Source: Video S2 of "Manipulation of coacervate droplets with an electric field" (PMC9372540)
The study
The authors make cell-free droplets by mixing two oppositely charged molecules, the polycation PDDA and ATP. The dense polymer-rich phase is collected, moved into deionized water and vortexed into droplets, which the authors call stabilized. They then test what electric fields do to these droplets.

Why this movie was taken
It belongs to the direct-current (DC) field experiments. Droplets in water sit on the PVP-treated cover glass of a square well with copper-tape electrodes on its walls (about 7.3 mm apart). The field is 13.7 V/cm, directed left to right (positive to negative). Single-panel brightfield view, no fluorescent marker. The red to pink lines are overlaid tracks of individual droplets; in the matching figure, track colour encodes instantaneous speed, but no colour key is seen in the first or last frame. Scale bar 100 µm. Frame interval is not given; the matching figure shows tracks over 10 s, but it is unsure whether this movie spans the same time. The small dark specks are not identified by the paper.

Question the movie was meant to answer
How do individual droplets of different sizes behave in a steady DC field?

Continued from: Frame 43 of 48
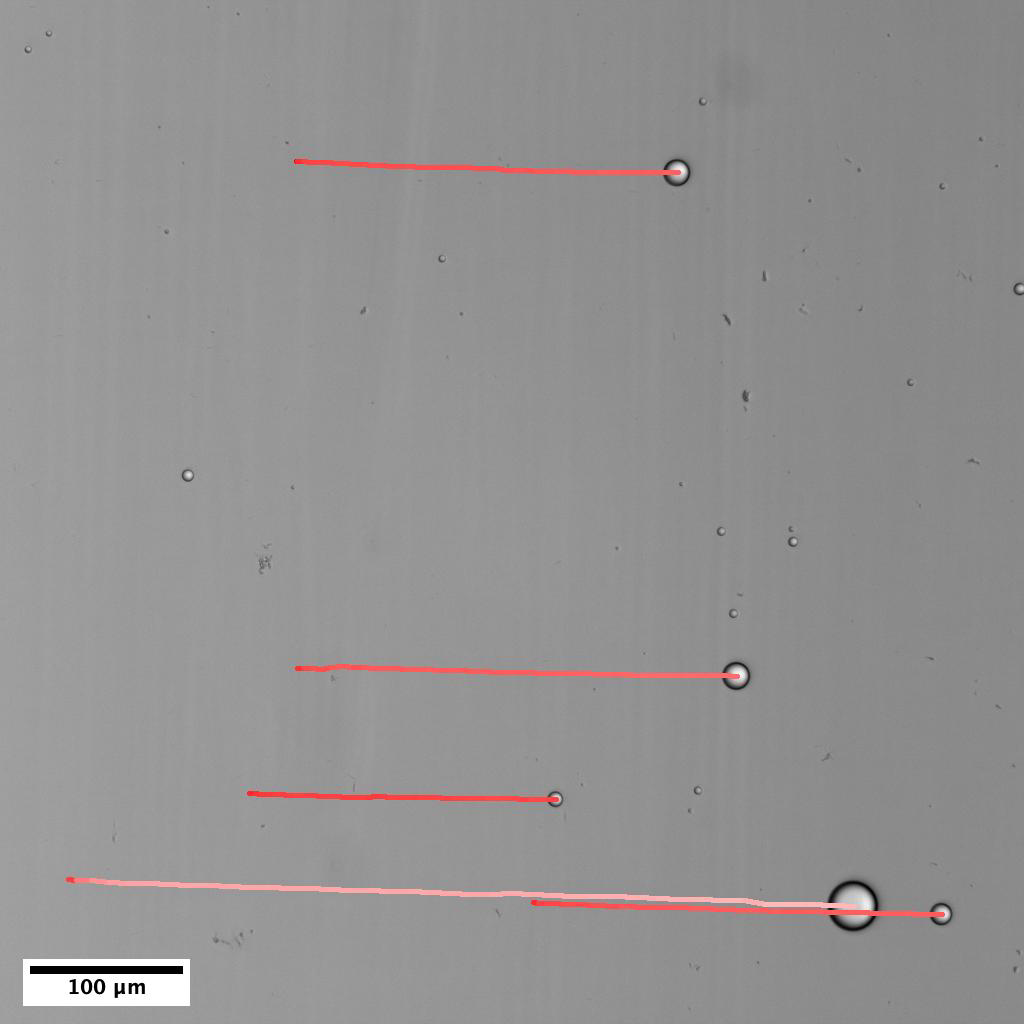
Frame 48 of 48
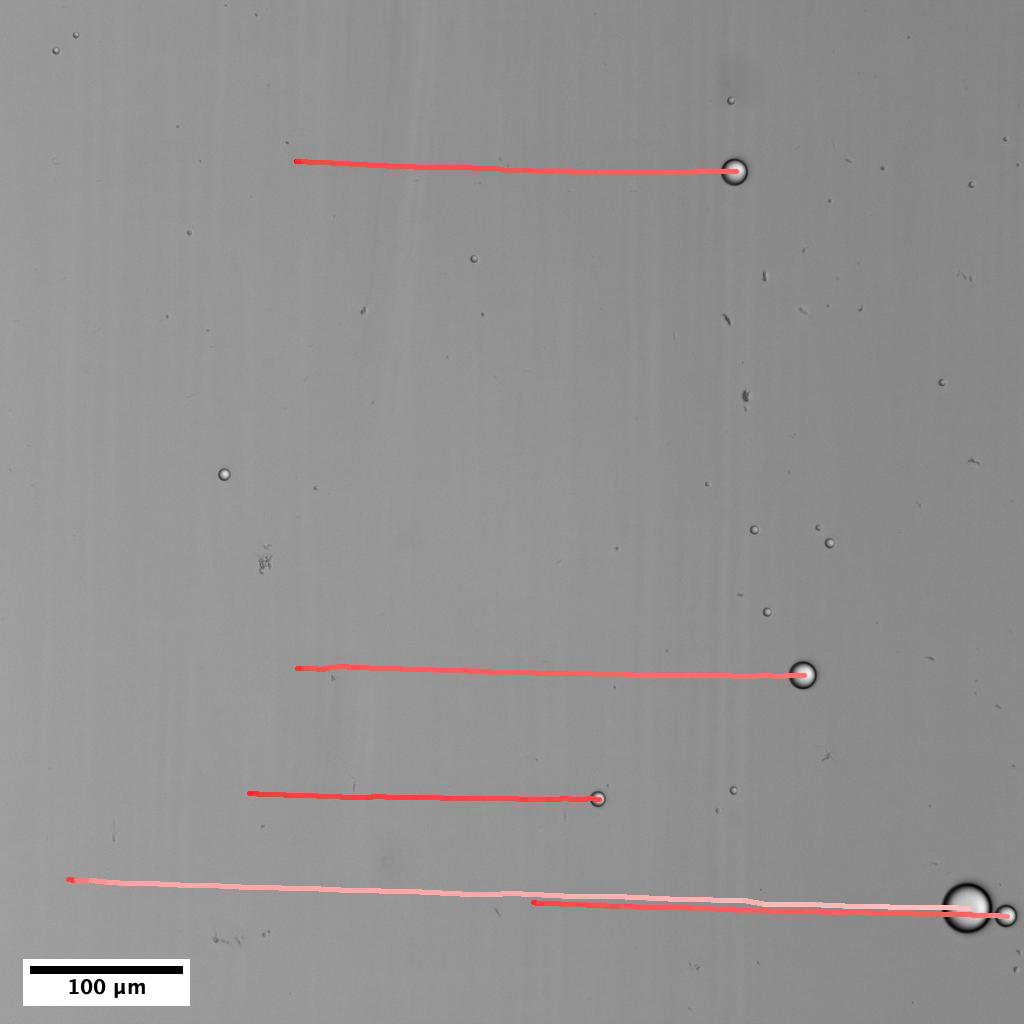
The largest droplet has almost caught the 15 µm one and now appears to push it along. The smaller droplet advances about 7-8 µm per frame until frame 46, then about 9 and 10 µm as the surface gap shrinks to roughly 12, 7 and then 2-3 µm. The largest holds about 15 µm per frame, and the other tracked droplets quicken only slightly, so this is probably a local interaction.

Weak coupling therefore needs a limit: it holds at larger gaps, but not just ahead of a large, fast droplet. Displaced water is the likely cause. Flow around a thin-cloud electrophoretic droplet should fade with the cube of distance, which would add roughly 1, 1.7 and 2.8 µm over the last three steps; the smaller droplet gains about 0.6, 1.4 and 3.1 µm. A droplet pulled by gravity would have disturbed its neighbour much sooner. Local field distortion could contribute. Direct charge repulsion is less likely, because ion screening in water usually acts over less than a micrometre.

The pair ends still separate and round, leaving fusion untested. Across the movie, all moving droplets head toward the negative electrode, and larger ones generally move faster.

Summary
PDDA-ATP droplets are membrane-free, polymer-rich liquids, here probably wrapped in a thin crosslinked skin that blocks fusion (PMC11338219). Their migration toward the negative electrode suggests net positive charge, consistent with about +25 mV reported for such droplets in deionized water (PMC11338219). Flow along the glass could add to the motion. Frame intervals are unknown, so times are frame numbers.

The droplets stay put through frame 4, move from frame 5, probably when the field came on, and take about five frames to near full speed. By frame 48 the 32 µm droplet has travelled about 588 µm, the 17-18 µm pair 287 and 331 µm, the 15 µm one 310 µm and the 10 µm one 229 µm; two of about 5-6 µm cover roughly 150 and 180 µm. The largest passes the 10 µm droplet between frames 19 and 25, barely disturbing it. From about frame 31 the pair and the 10 µm droplet quicken by 11-13%, the largest by about 6% and the 15 µm one hardly at all. In frames 46-48 the largest closes on the 15 µm droplet, which speeds up ahead of it. The larger droplets remain round, and no fusion is visible.

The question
The movie partly answers the question. In a steady DC field, individual droplets of all sizes migrate toward the negative electrode, nearly straight and without visible deformation, and larger ones generally move faster. Once steady, the largest covers about 13-15 µm per frame, the 10 µm droplet 5-6 µm and those near 5 µm about 3-4 µm. Similar sizes can differ with location, and only one droplet is very large. The cause of the size dependence stays unresolved here, because charge, height and internal flow are not measured. In a companion movie by the same authors, droplet chains under a reversed DC bias turn around and again move toward the negative side, supporting electrical drive. Absolute speeds cannot be calculated without frame timing.

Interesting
1. The 15 µm droplet accelerates from about 7-8 to 10 µm per frame as the largest approaches within 2-3 µm (frames 46-48). The gain roughly matches water displaced by an electrophoretic droplet, a flow that fades with the cube of distance. Confidence is moderate: one pair, few frames. Tracer particles and a longer view through contact would test this, and whether the interface resists fusion.

2. Tiny droplets still drift, as if a shared baseline underlies a speed that rises with size. Theory for liquid droplets predicts this form, a size-independent term plus one proportional to radius, and peptide coacervates follow it (PMC11053090). Wall flow could also supply the baseline. The pattern is fairly clear, the mechanism likely but untested here. Neutral tracers, several heights and imaging of internal flow would separate these.

3. Droplets are nudged by stationary specks at least four times: 1-2 µm for the largest (frames 26-27 and 39) and a 17-18 µm one (frames 8-9), and about 7 µm for one of about 8 µm, which slows before frame 37 and then regains speed. They probably glide just above the glass over a thin water film without wetting obstacles. Confidence is moderate, since the specks' height and nature are unknown. Side-view or interference imaging near the glass, with patterned posts, would test it.

